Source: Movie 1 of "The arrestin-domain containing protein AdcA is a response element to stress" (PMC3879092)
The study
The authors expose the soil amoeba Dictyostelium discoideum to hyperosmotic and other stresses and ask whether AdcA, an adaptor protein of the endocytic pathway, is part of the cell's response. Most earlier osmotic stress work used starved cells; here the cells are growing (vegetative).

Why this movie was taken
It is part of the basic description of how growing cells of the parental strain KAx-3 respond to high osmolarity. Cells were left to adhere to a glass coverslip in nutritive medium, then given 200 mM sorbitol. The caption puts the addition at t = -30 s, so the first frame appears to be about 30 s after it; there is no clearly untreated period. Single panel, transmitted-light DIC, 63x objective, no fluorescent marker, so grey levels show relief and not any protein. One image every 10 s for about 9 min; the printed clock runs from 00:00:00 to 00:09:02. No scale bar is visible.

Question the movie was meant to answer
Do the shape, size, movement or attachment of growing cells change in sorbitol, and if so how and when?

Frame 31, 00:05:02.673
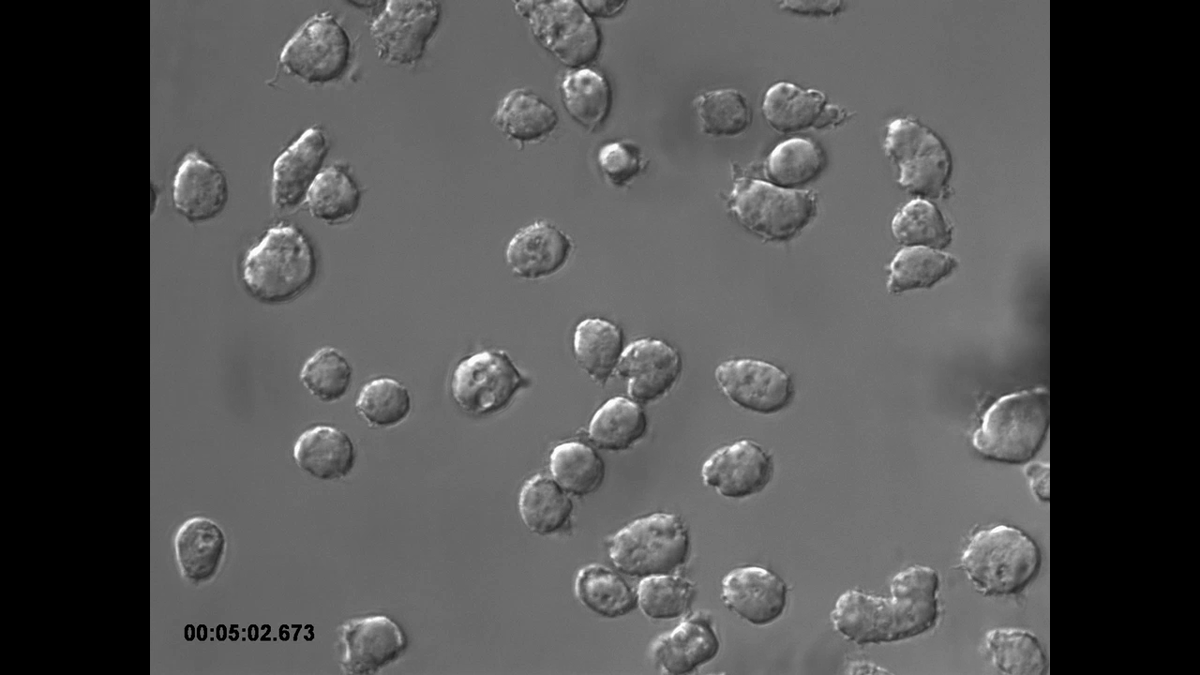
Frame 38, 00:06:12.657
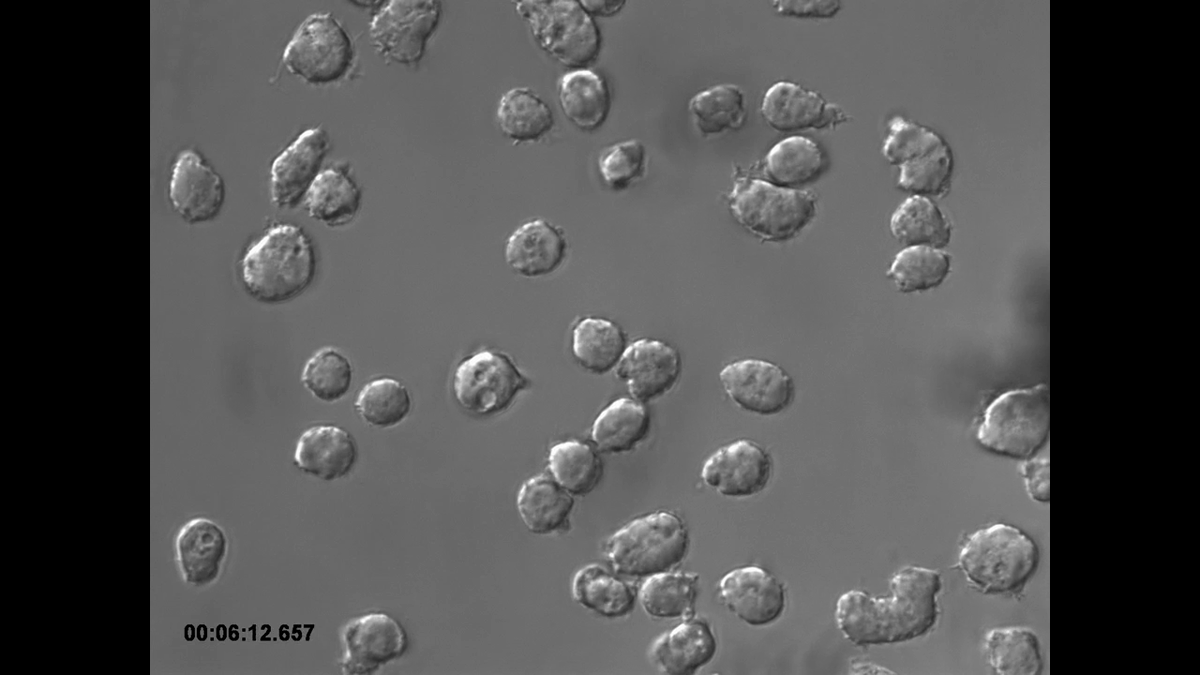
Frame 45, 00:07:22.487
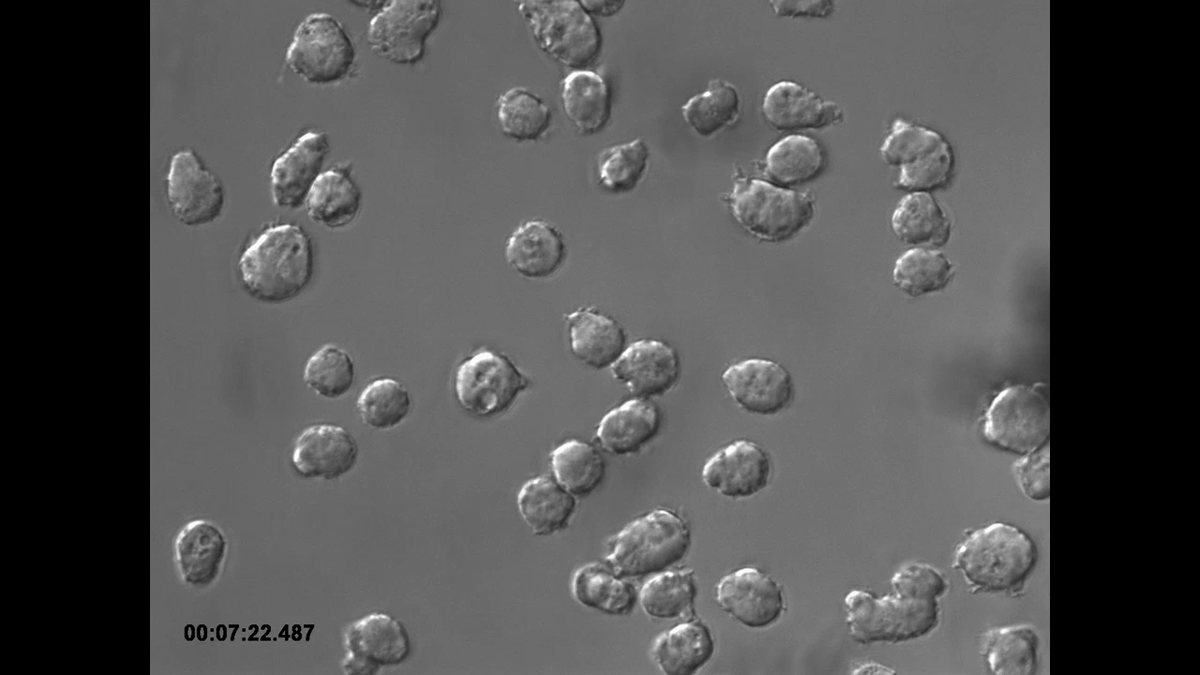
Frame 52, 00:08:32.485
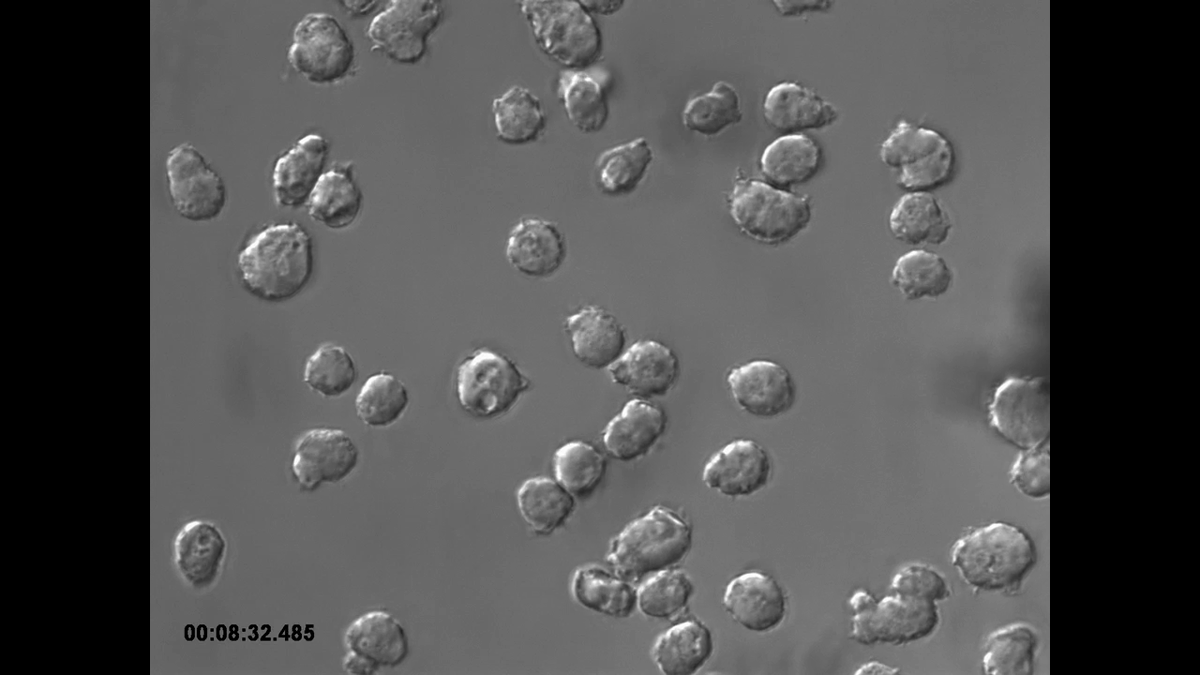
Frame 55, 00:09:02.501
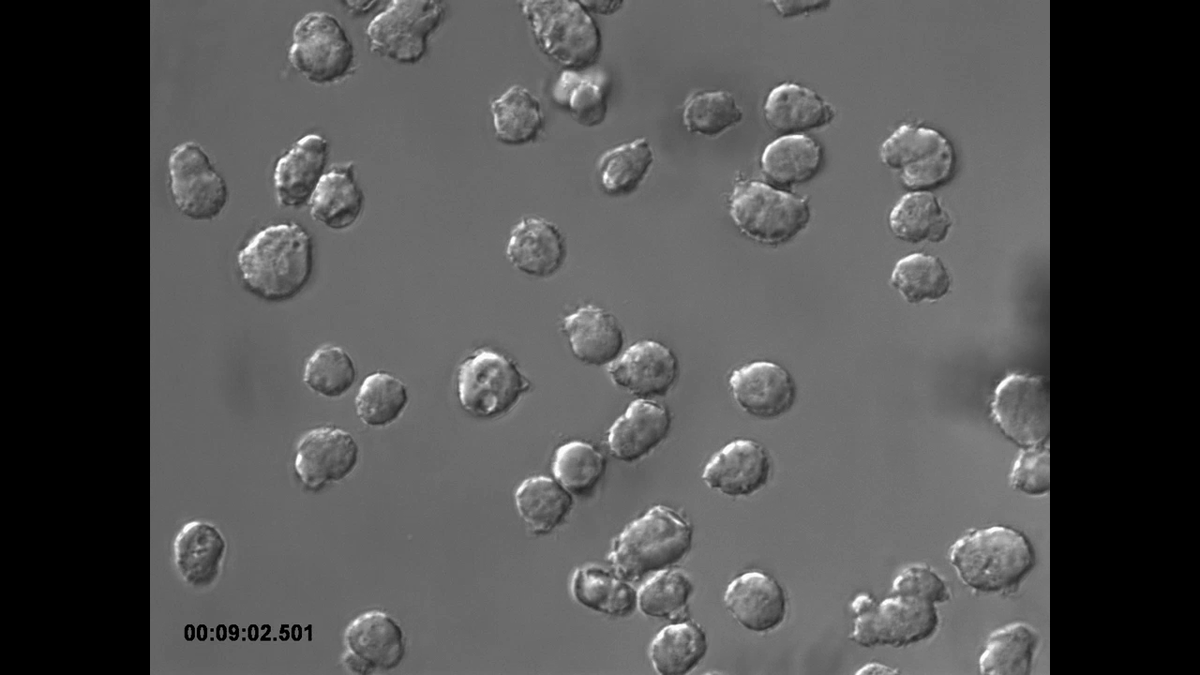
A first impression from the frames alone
Second, delayed phase: many arrested cells develop waists, notches and two-lobed shapes after rounding is finished. Seen: outlines are mostly round or oval and steady by about 03:52. From about 05:00, and most clearly from 06:12 to 08:32, separate cells across the field acquire necks or notches that build over tens of seconds and mostly persist. Inference: simple osmotic shrinkage would be expected to settle to a steady shape. Late loss of symmetry in several unconnected cells suggests an active second step, such as uneven reassembly of cortical myosin II, or buckling of excess membrane over a shrunken cell. From earlier work, myosin II in Dictyostelium leaves filaments, relocalises and reassembles in high osmolarity, so a delayed cortical pattern is plausible. The background describes no second phase.

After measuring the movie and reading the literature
A few rounded amoebae slowly push out lobes
Five to eight minutes after sorbitol, most amoebae stay round or become rounder, but at least 3 of 27 measured cells slowly push out one blunt lobe with a notch beside it.

The tests that would settle cause - an untreated control, actin, myosin or membrane markers, 3D imaging - do not exist for this movie, and the population tests that could be run came out against the headline.

Growing Dictyostelium given 200 mM sorbitol retract and round up. The first reader proposed a second phase in which many cells develop waists and notches. Across 27 tracked cells, mean solidity keeps rising, mean notch depth stays flat and the rate of shape change is constant after five minutes. With translation and rotation removed, late bulging is not significantly larger than early bulging (4.0 against 3.6 px, p = 0.17). Several cells lose notches in the same period. The L-shaped and C-shaped cells named as examples already had their form by frames 16-24.

A few cells nevertheless change. By unblinded eye, 7 of about 30 gain a lobe or waist after five minutes. A registered measurement supports 3 of 27: the left-edge cell, the cell below the round pair and the middle chain cell. Their edges move out 8.6-10 px and their areas grow 9-19%, while the median cell loses about 3%. Two more cells pass the thresholds without a visible notch; two lobed by eye fail. Focus is steady and common drift below half a pixel.

In these three cells, outward growth exceeds inward change, so the notch is best read as the base of a lobe rather than a constricting furrow. Growth is gradual: at most 2.8 px, about 0.5 um, in 10 s, slow for a bleb, and sorbitol reduces blebbing in confined cells of this species. Weak protrusion or slow bulging is my inference; tilt or flattening can also widen a projected outline and is not excluded. Edge turnover and single-cell displacement rise late, but retraction rises as well, and loosening attachment would look the same. Nothing here tests myosin or membrane buckling, or shows that sorbitol causes the lobes.

The paper says cells round, shrink, stop moving and detach, and places recovery past 90 min. It does not describe lobes in the passages read. Fig. 3A is by eye cropped from this movie and shows two notched cells at five minutes without comment, though these notches are earlier ones. Its 'no sorbitol' panel matches the movie's first frame, which the movie legend places 30 s after addition. Fig. 5A shows irregular cells in glucose at 30 min.

The nearest outside paper, on confined developed cells, shows pseudopod movement in 100 mM sorbitol. What remains new is small: slow single lobes at 5-8 min in 3 of 27 unconfined growing cells of one uncontrolled movie.

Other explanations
1. Residual shape change: uneven retraction, detachment, tilting or flattening of cells that were never round. Explains 37 and 11 (early form) and 5 and 7 (no net outward growth). For 14, 27, 28 it needs tilt or flattening giving a one-sided bulge and 9-19% more area; not excluded without 3D. About 0.35.
2. Pressure-driven blebs. For: smooth rounded lobes. Against: largest step 2.8 px (about 0.5 um) in 10 s and growth over minutes; sorbitol reduces bleb number and size in confined Dictyostelium (PMC5051935). Small stacked blebs between frames are not excluded. About 0.08.
3. Myosin II furrow or buckling of excess membrane (first reader). Against: in the clean cells outward growth exceeds inward change. Inward change does exceed outward in 5 and 37, so a furrow there is untested. About 0.07.
4. Focus or stage artefact for the whole set: excluded by steady focus and small drift; single-cell tilt is in rival 1.
5. Ordinary behaviour of untreated cells: cannot be tested; there is no control movie.

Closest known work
Nearest: PMC3879092 (opened), same movie: rounding, shrinkage and stopped motility reported; the late lobes in 14, 27, 28 are not described.
Nearest outside it: PMC5051935 (opened in part): 100 mM sorbitol gives fewer, smaller blebs and more pseudopod movement in confined, developed Dictyostelium. Same: protrusion continues in sorbitol. Differs: confinement, cAMP gradient, developed cells, lower dose.
PMC1888708 (opened in part): fast shrinkage, shape change and a continuous actin cortex; volume recovery in about an hour at 50-100 mM; no lobes in the passages read.
PMC3315007 (opened): sorbitol rounding and cortical actin shell; no second phase in the passages read.
PMC4395349 (opened in part): hyperosmotic cryoprotectants cause blebs in HeLa cells; other cell, far stronger shock.
PMC7007555 (opened): searched for sorbitol and osmotic terms, nothing relevant.
The myosin and cortex papers in reference lists (Kuwayama 1996; EMBO J 1999) were not opened.
Left as new: only the timing (5-8 min), slow growth and single blunt form in unconfined growing cells, in 3 of 27 cells of one movie.

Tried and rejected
Population solidity, notch depth and shape-change rate as proof of a second phase: flat or opposite. Registered early-versus-late bulge comparison: no significant rise, p = 0.17. Unregistered radial moves: not specific, as unlobed cells 19 and 20 also reach 13 px. Cells 5 and 7 as outward lobes: not supported after registration. 'Roughly a quarter of cells', from my first draft: rested on unblinded scoring, withdrawn. Watershed split of the spindle and its neighbour and of the bottom cluster failed; judged by eye only. Cell 12's 34% area gain: rejected, probably refocusing or tilt. Whole-field phase correlation: unstable in early frames; replaced by common-mode cell displacement.

